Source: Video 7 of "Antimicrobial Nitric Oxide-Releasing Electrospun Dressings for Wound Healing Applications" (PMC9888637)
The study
The authors make electrospun polycaprolactone/gelatin membranes, load them with a nitric oxide donor, and test their material properties, their action on bacteria and the effect of their leachates on cultured human skin cells.

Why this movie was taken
It is the untreated control for an in vitro gap assay; companion movies show cells in medium conditioned by membranes with or without nitric oxide. Human HaCaT keratinocytes from a single clone stably expressing GFP (green, marks the cells) were seeded on both sides of a 2-well culture insert. After 6 h the insert was removed, leaving a cell-free gap. Live widefield fluorescence, 10x objective, one image every 30 min for 16 h (33 frames). Single panel: a vertical field with the gap running top to bottom, and empty black margins at left and right. No clock or scale bar is printed.

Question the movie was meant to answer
Without any membrane leachate, how do the keratinocytes and the gap between them behave over the imaging period?

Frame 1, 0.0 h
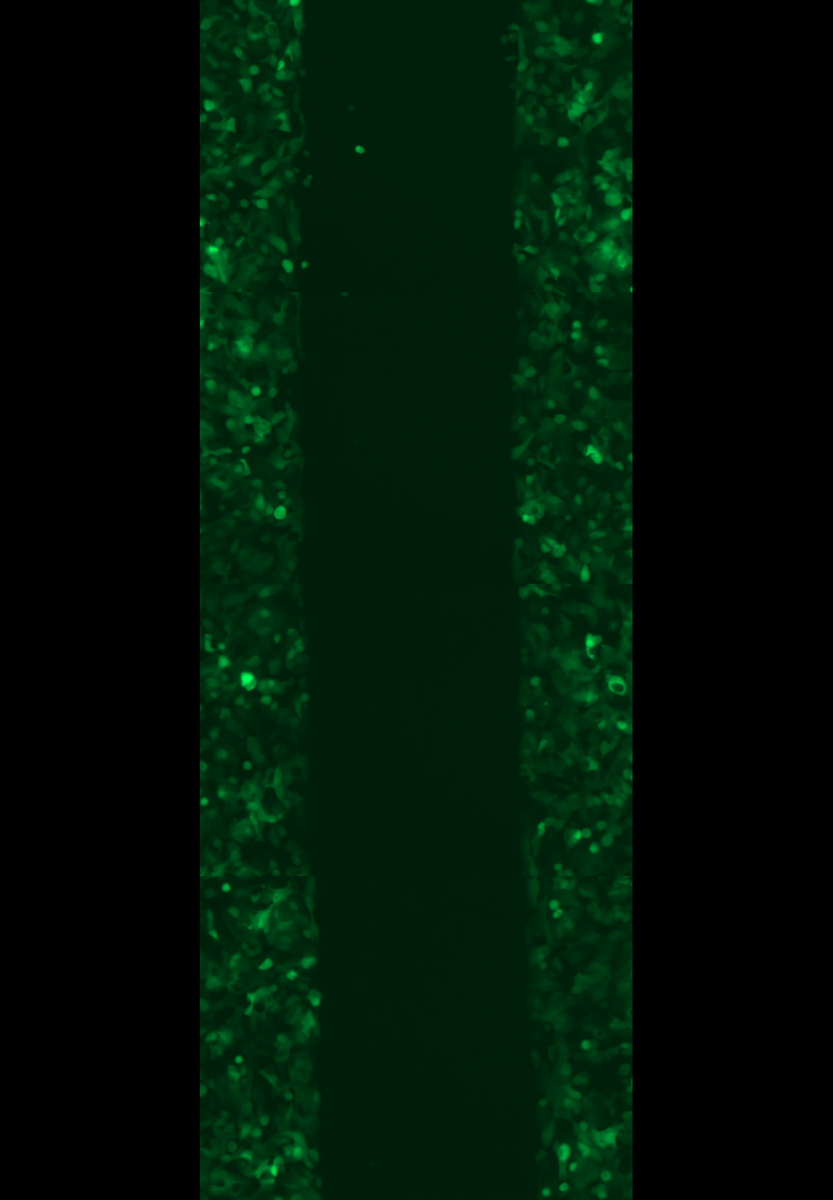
These are two sheets of HaCaT keratinocytes, an immortalised human skin line, facing each other across bare culture plastic. Keratinocytes hold to the substrate through integrins and to their neighbours through E-cadherin junctions and desmosomes. In other keratinocyte cultures, a free edge releases border cells from contact on one side; they extend Rac- and actin-driven lamellipodia, and pull followers along through their junctions, aided by EGF receptor-ERK signalling. The movie asks how far this intrinsic response goes without membrane leachate. Over 16 h, crawling and spreading should probably matter more than division, since HaCaT cells take roughly a day to double.

At this point the sheets have not visibly begun to invade. Their borders are still nearly straight and parallel, moulded by the insert wall, so the cells were kept out rather than torn away as in a scratch. Some border cells lie stretched along the edge, and no broad protrusions are evident, although thin lamellae could be too dim to see. Behind the border, cells are crowded and mix spread, angular shapes with compact round ones, as expected only hours after seeding; the round cells may be still spreading, dividing or dying. GFP brightness varies despite the clonal origin, probably through differences in expression and cell thickness. The gap is empty except for a stray bright body, perhaps a loose cell.

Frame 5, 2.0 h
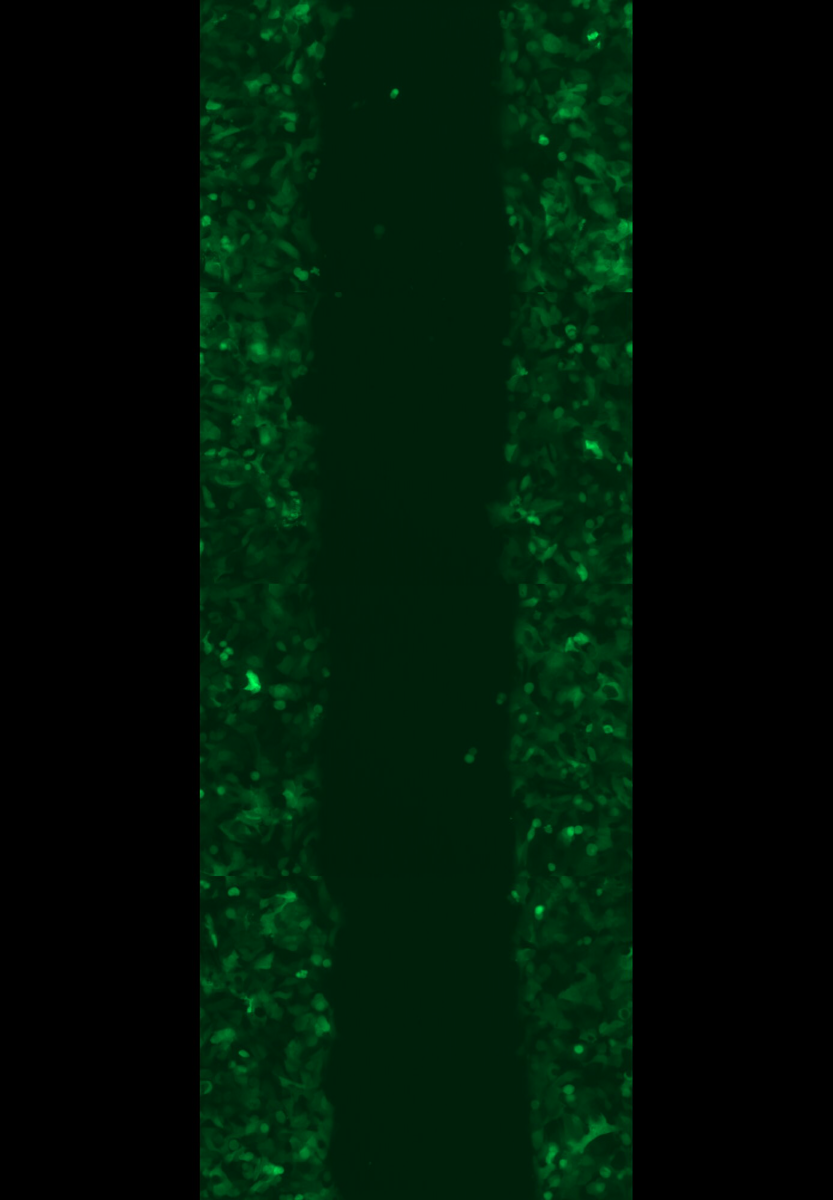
Both keratinocyte sheets have begun to invade, starting slowly and gathering pace. The gap narrows by roughly one-eighth, about 6% of its starting width per hour, and cell speeds are still rising. In one sheet, border rows start first: by 1.0 to 1.5 h they move nearly twice as fast as cells many rows back, so the tissue stretches behind its edge as motion spreads rearward. In the other, followers keep up with border cells from the start. In other epithelia, EGF receptor-ERK activity passes from front to rear in this way (PMC12377714); no such signal is labelled here.

The straight, moulded edges give way to shallow bulges with a dim, diffuse fringe, consistent with border cells flattening and extending thin lamellae, where little GFP lies in the light path. A spread cell at one border shows this directly, pushing a broad, dim apron over the bare plastic while its compact, bright neighbours stay behind.

The front remains continuous, so neighbours are probably holding their junctions as they advance. One rounded cell near the opposite border breaks into bright specks, probably blebbing or dying. Elsewhere a compact round cell splits into two that respread between 1.0 and 1.5 h, a probable division.

The isolated bodies in the gap appear, vanish or drift along it, so they are probably loose cells or debris rather than migrating pioneers.

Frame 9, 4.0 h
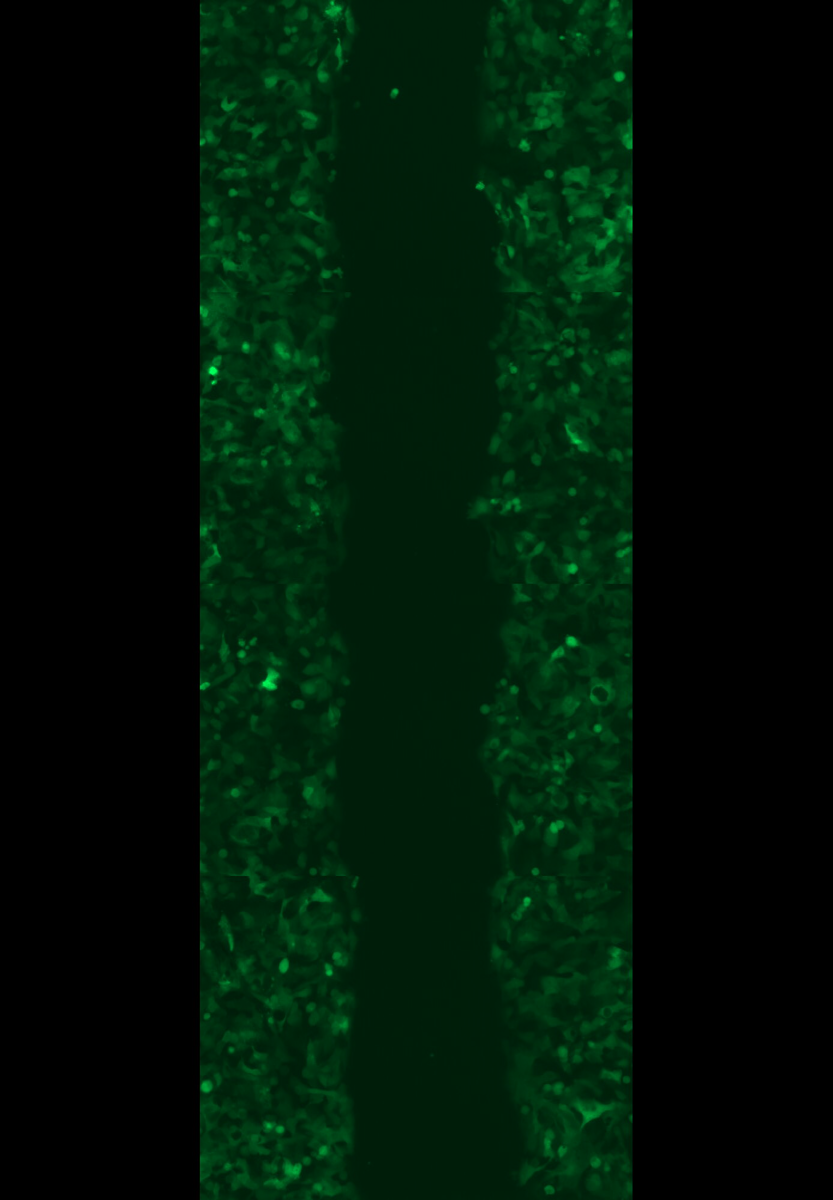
Both keratinocyte sheets now advance as whole sheets and are speeding up. They narrow the remaining gap by roughly one-fifth, at about 9% of its starting width per hour, half as fast again as in the first two hours. Bright cells several rows behind each border travel inward almost as far as the front itself, with little exchange of neighbours. The sheets move in opposite directions while a stray body in the gap stays fixed, so stage drift cannot explain this. Coordinated crawling therefore probably outweighs border spreading. In other epithelia, such movement combines pulling through cadherin junctions with hidden "cryptic" lamellipodia in follower cells; neither is resolved here.

The leading lamellae remain thin and dim. A speck beside one border stays put until this faint fringe reaches it around 3 h, then moves forward with it, so it was probably picked up or pushed.

The cell that broke into specks fades and disperses, supporting death, yet the nearby front keeps advancing. Two cells well behind the borders draw up into compact bodies and split into pairs, at about 3.0 and 3.5 h, and the pairs then flatten again, so a few cells divide as the sheets travel.

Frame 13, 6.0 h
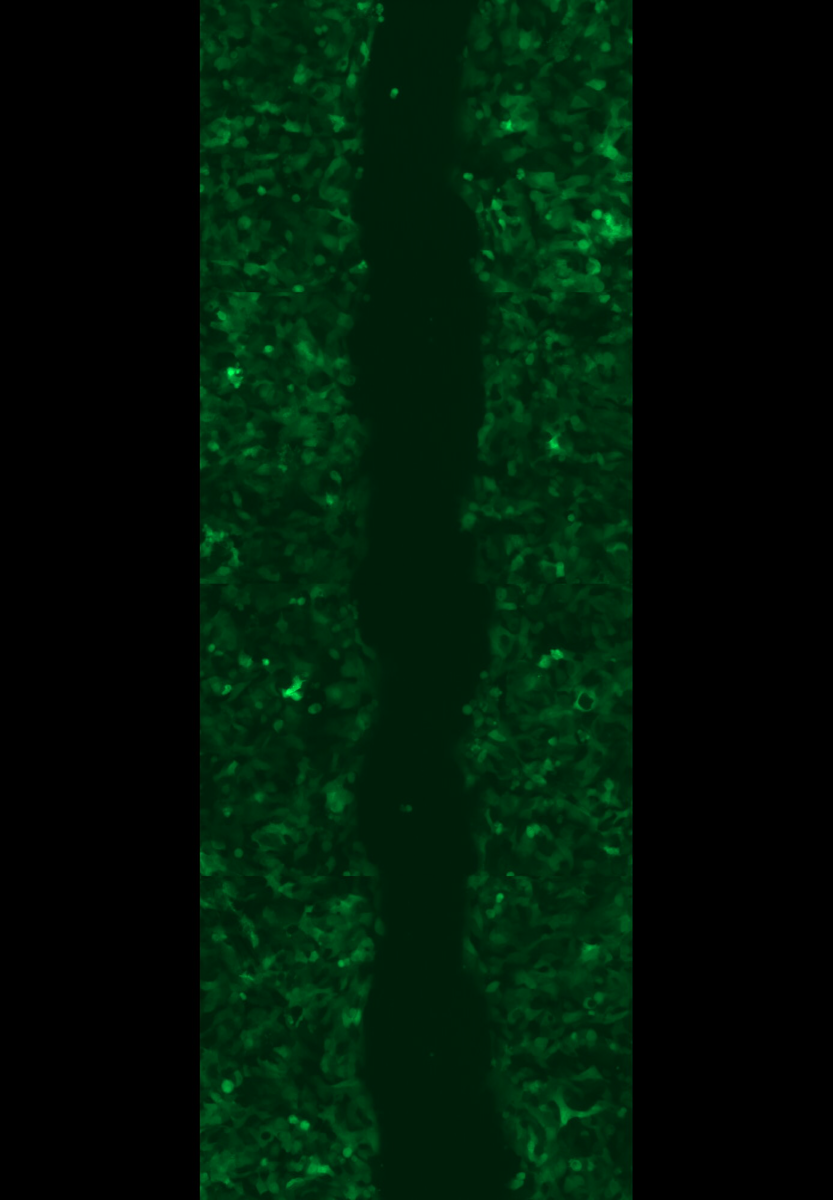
Both keratinocyte sheets keep closing the gap as cohesive layers, taking nearly 30% of its remaining width without a pause and still gaining a little speed. Traction probably reaches deep into the tissue: marked bright cells many rows back travel about as far as the border, and new bright cells enter from the field's outer edge. The stray body in the gap again stays put, confirming true migration.

The borders are becoming more uneven, with opposing bulges nearing each other while other stretches lag. The cell group that spread out early as an apron now advances a little less than the border average, yet its neighbours regain only a small part of its lead, so bulges are relatively stable features of the edge. At a concave stretch nearby, cells lie elongated along the margin; in other epithelia such curves can carry a contractile actomyosin cable, but none can be resolved here.

A round cell behind that border turns lumpy and speckled from about 5 h, probably blebbing and dying, while the surrounding sheet moves on. Two other round cells split into pairs, at about 4.5 and 5.0 h, and their daughters spread apart, so occasional division accompanies migration.

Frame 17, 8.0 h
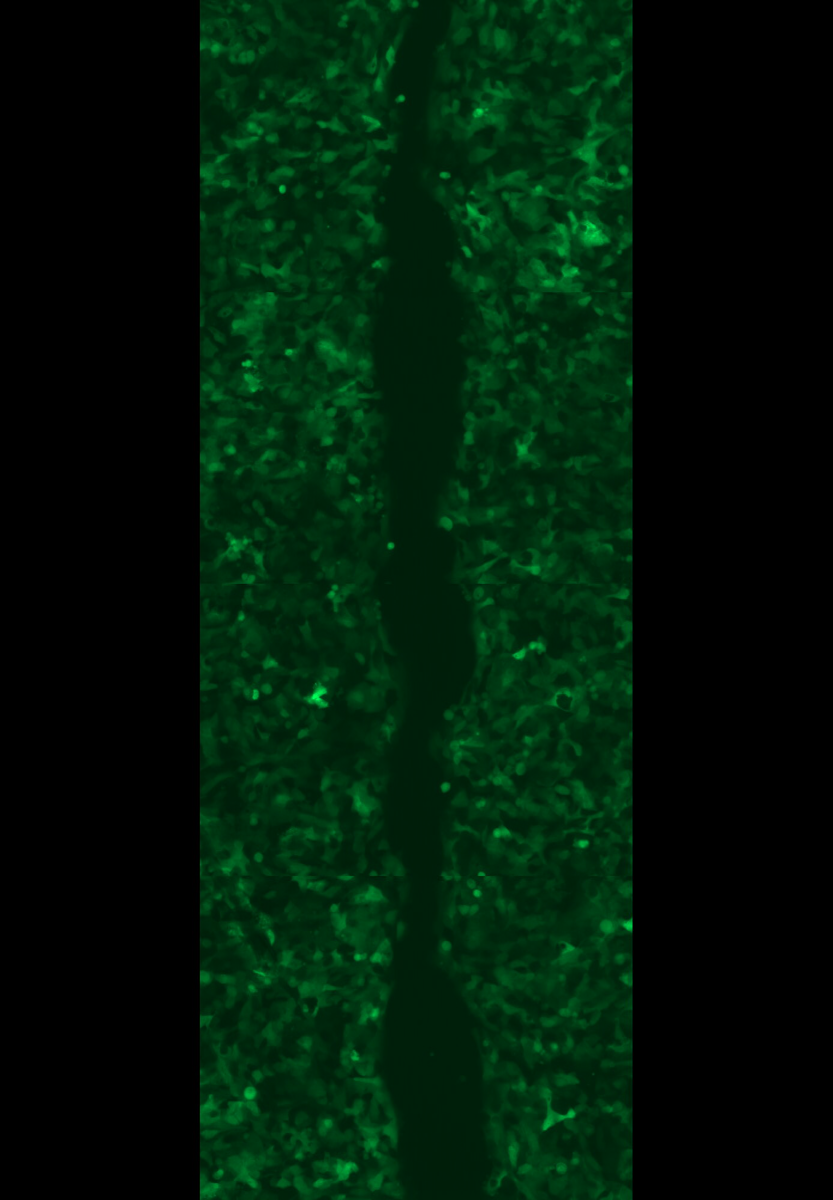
Both keratinocyte sheets are migrating at about their top speed and have taken nearly half of the width left at 6.0 h. The gap now loses about 11% of its starting width per hour, and cells at the border and many rows back move almost equally fast. Opposing bulges nearly meet in several places, but bare channel still separates the visible fronts. Dim lamellae already extend past some brighter cell bodies, so first contact may be closer than GFP suggests.

The gap is becoming a chain of necks and bays. The bays advance too, but do not catch up with the bulges, and cells in the concave stretch stay elongated along the margin as it moves. A strong actomyosin purse-string would tend to straighten such curves, so crawling probably still dominates, with each bulge inheriting its earlier lead.

Behind the front, some compact round cells open into flatter, angular shapes, probably respreading after late attachment or division; one splits into a pair at 7.5 h that then flattens, favouring division there. The stationary body in the gap shifts slightly only once the advancing border reaches it, again consistent with being pushed or picked up.

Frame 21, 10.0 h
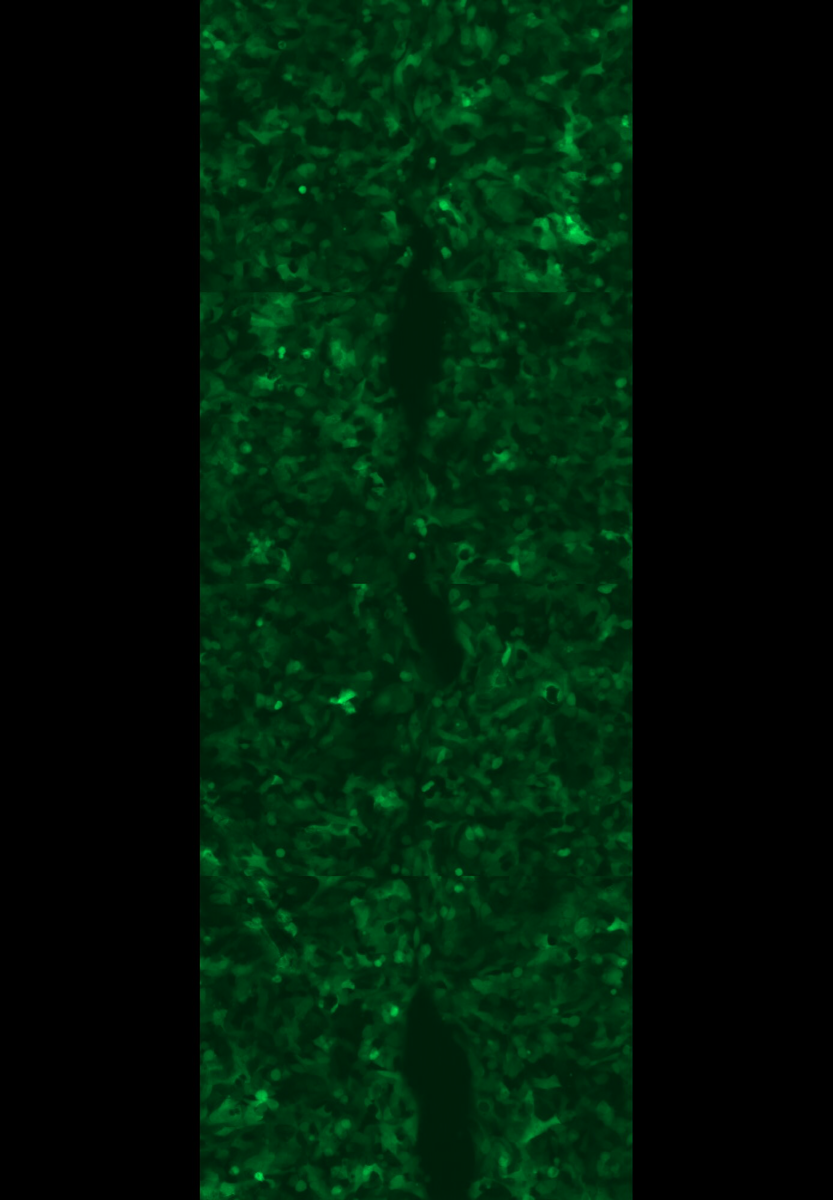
The keratinocyte sheets have begun to merge, breaking the continuous channel into separate pockets. The foremost bulges meet first, near one end of the gap by about 9.0 to 9.5 h and along the long neck soon after. Narrow dark seams persist there, so the cells may be touching through thin lamellae, but mature junctions cannot be inferred. In other epithelia, opposing protrusions engage E-cadherin and lower Rac activity, switching cells from crawling to adhesion.

Contact may already be slowing the edge: one bright body at a closing neck moves inward quickly until 8.5 h, then almost stops, and cells nearest the midline lose a third to a half of their speed by 10.0 h. Followers many rows back slow by only about a fifth, so the halt has not spread through the tissue and cells may be packing toward the seam.

At the neck that closes first, a border cell rounds up by 9.0 h, splits into two by 9.5 h, and the pair spreads across the closing join, a clear division at the front itself.

The open pockets keep narrowing mainly from their sides, losing about 35 to 55% of their greatest width, while their ends taper. They stay elongated, favouring continued crawling over strong purse-string rounding.

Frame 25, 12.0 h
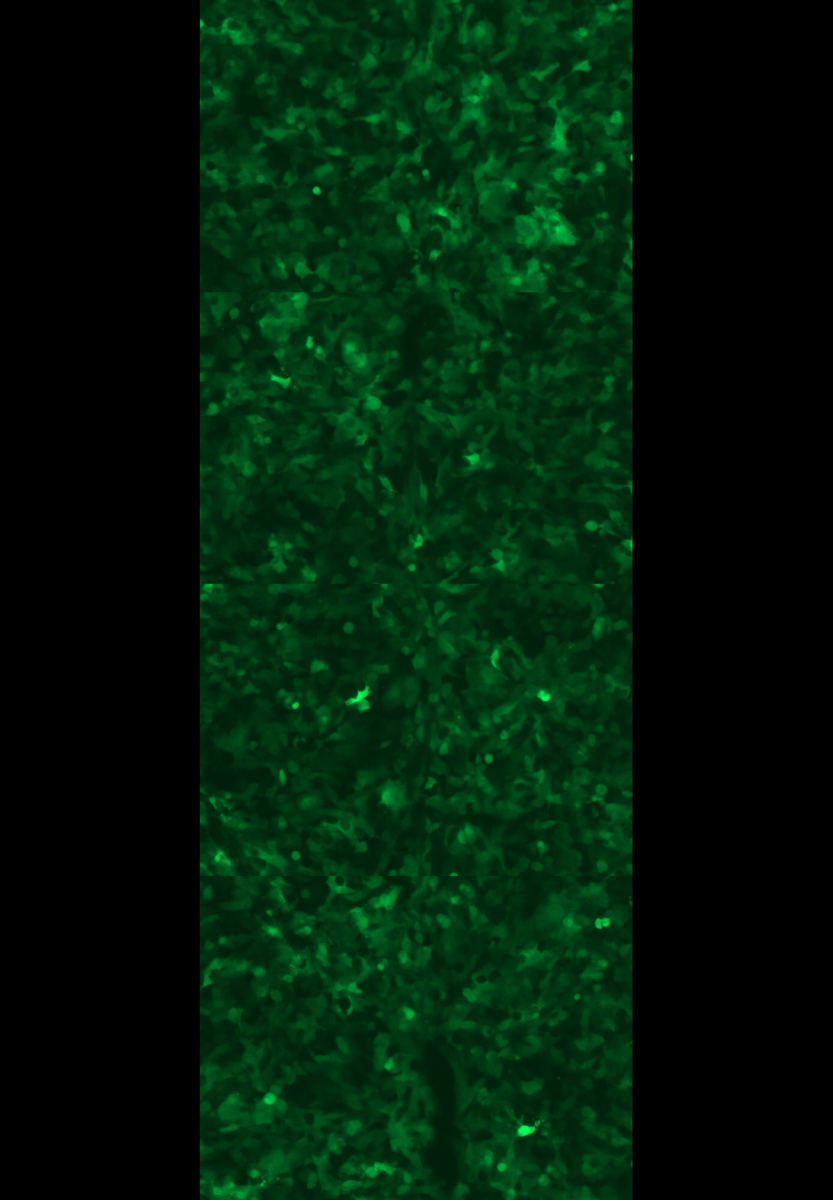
The two sheets are becoming one layer. The middle pocket closes by about 11.5 h, the upper one shrinks to a faint slit by 12.0 h, and the lowest loses about half its width. The slit is dim rather than clearly empty, so thin lamellae probably already cover part of it. The seams at earlier contacts become harder to trace, consistent with cells spreading and fitting together across the join; junction maturation remains a guess.

Motion is fading first near the join. Cells there drop below half their top speed by about 11 h, while those many rows back still exceed it at 12.0 h. Beside the upper seam, a small bright cell almost stops after 11.0 h, while a round cell several rows behind it keeps moving inward. This unequal motion supports packing toward the seam, probably through contact inhibition of locomotion.

Far from the seam, one flat cell rounds up by 11.0 h and is a pair by 12.0 h, a convincing division. Another spread cell, near the open pocket, pulls in its arms and leaves beaded remnants behind a compact body, more like dying or detaching than dividing. Such scattered events can hardly account for this closure, so migration still dominates.

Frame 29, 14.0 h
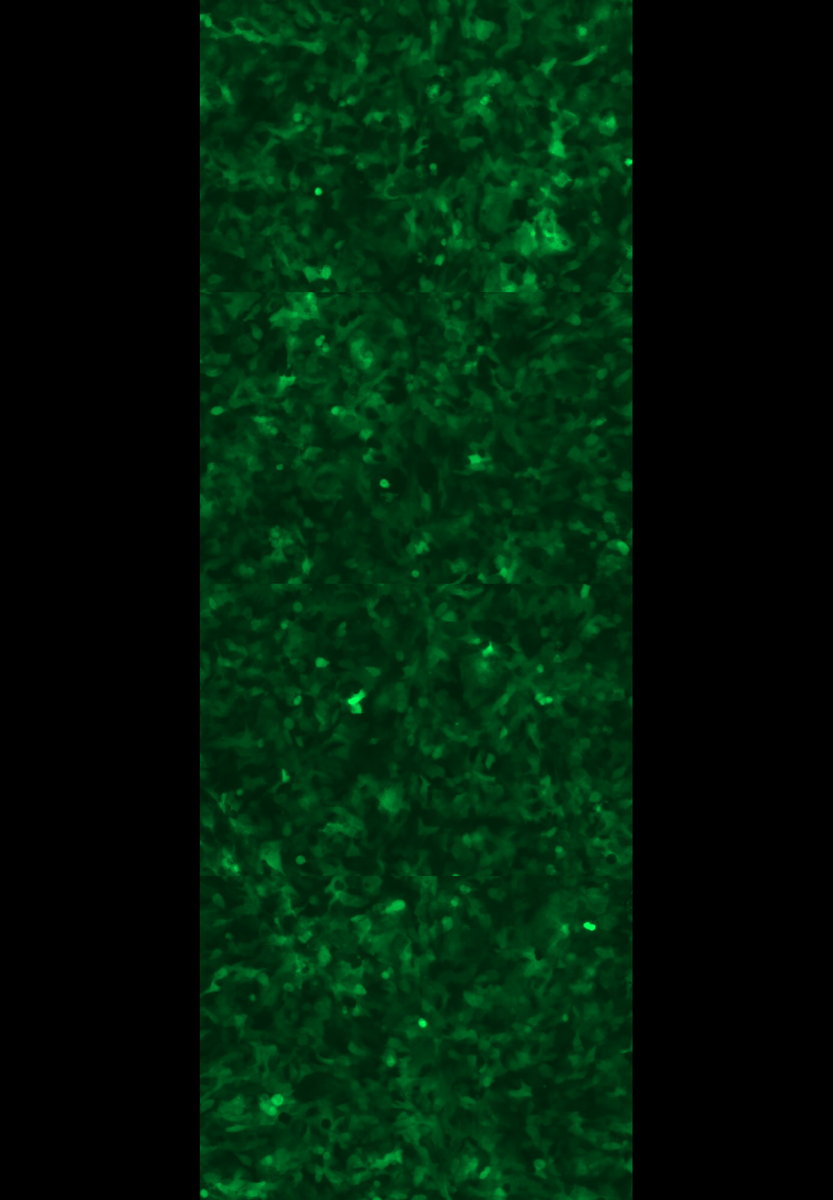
The two keratinocyte sheets now form one continuous layer. The lowest pocket narrows to a slit by 12.5 h and is covered by about 13.0 h, and the faint upper slit also fills in. No continuous gap remains at 14.0 h, though dim patches could be thin or weakly expressing cells, or small holes.

Closure now quiets cells well away from the join. Bright marker cells on both sides of the middle stretch, which merged earlier, hardly move, while rows level with the last-closing pocket still drift inward. This fits loss of the free edge spreading as a local stop signal, probably through contact inhibition and crowding. Cells along the join still change shape, suggesting continued rearrangement.

The compact cell beside the last pocket vanishes between 12.5 and 13.0 h, favouring death or detachment over division. The daughters of the 12.0 h division begin to respread by 13.0 h, then draw up again into compact, bright bodies by 14.0 h. Division continues elsewhere: at least three round cells split into pairs at 13.5 to 14.0 h, and one pair near the upper join is already spreading. Two more cells near the join become round and bright, perhaps entering mitosis or dying.

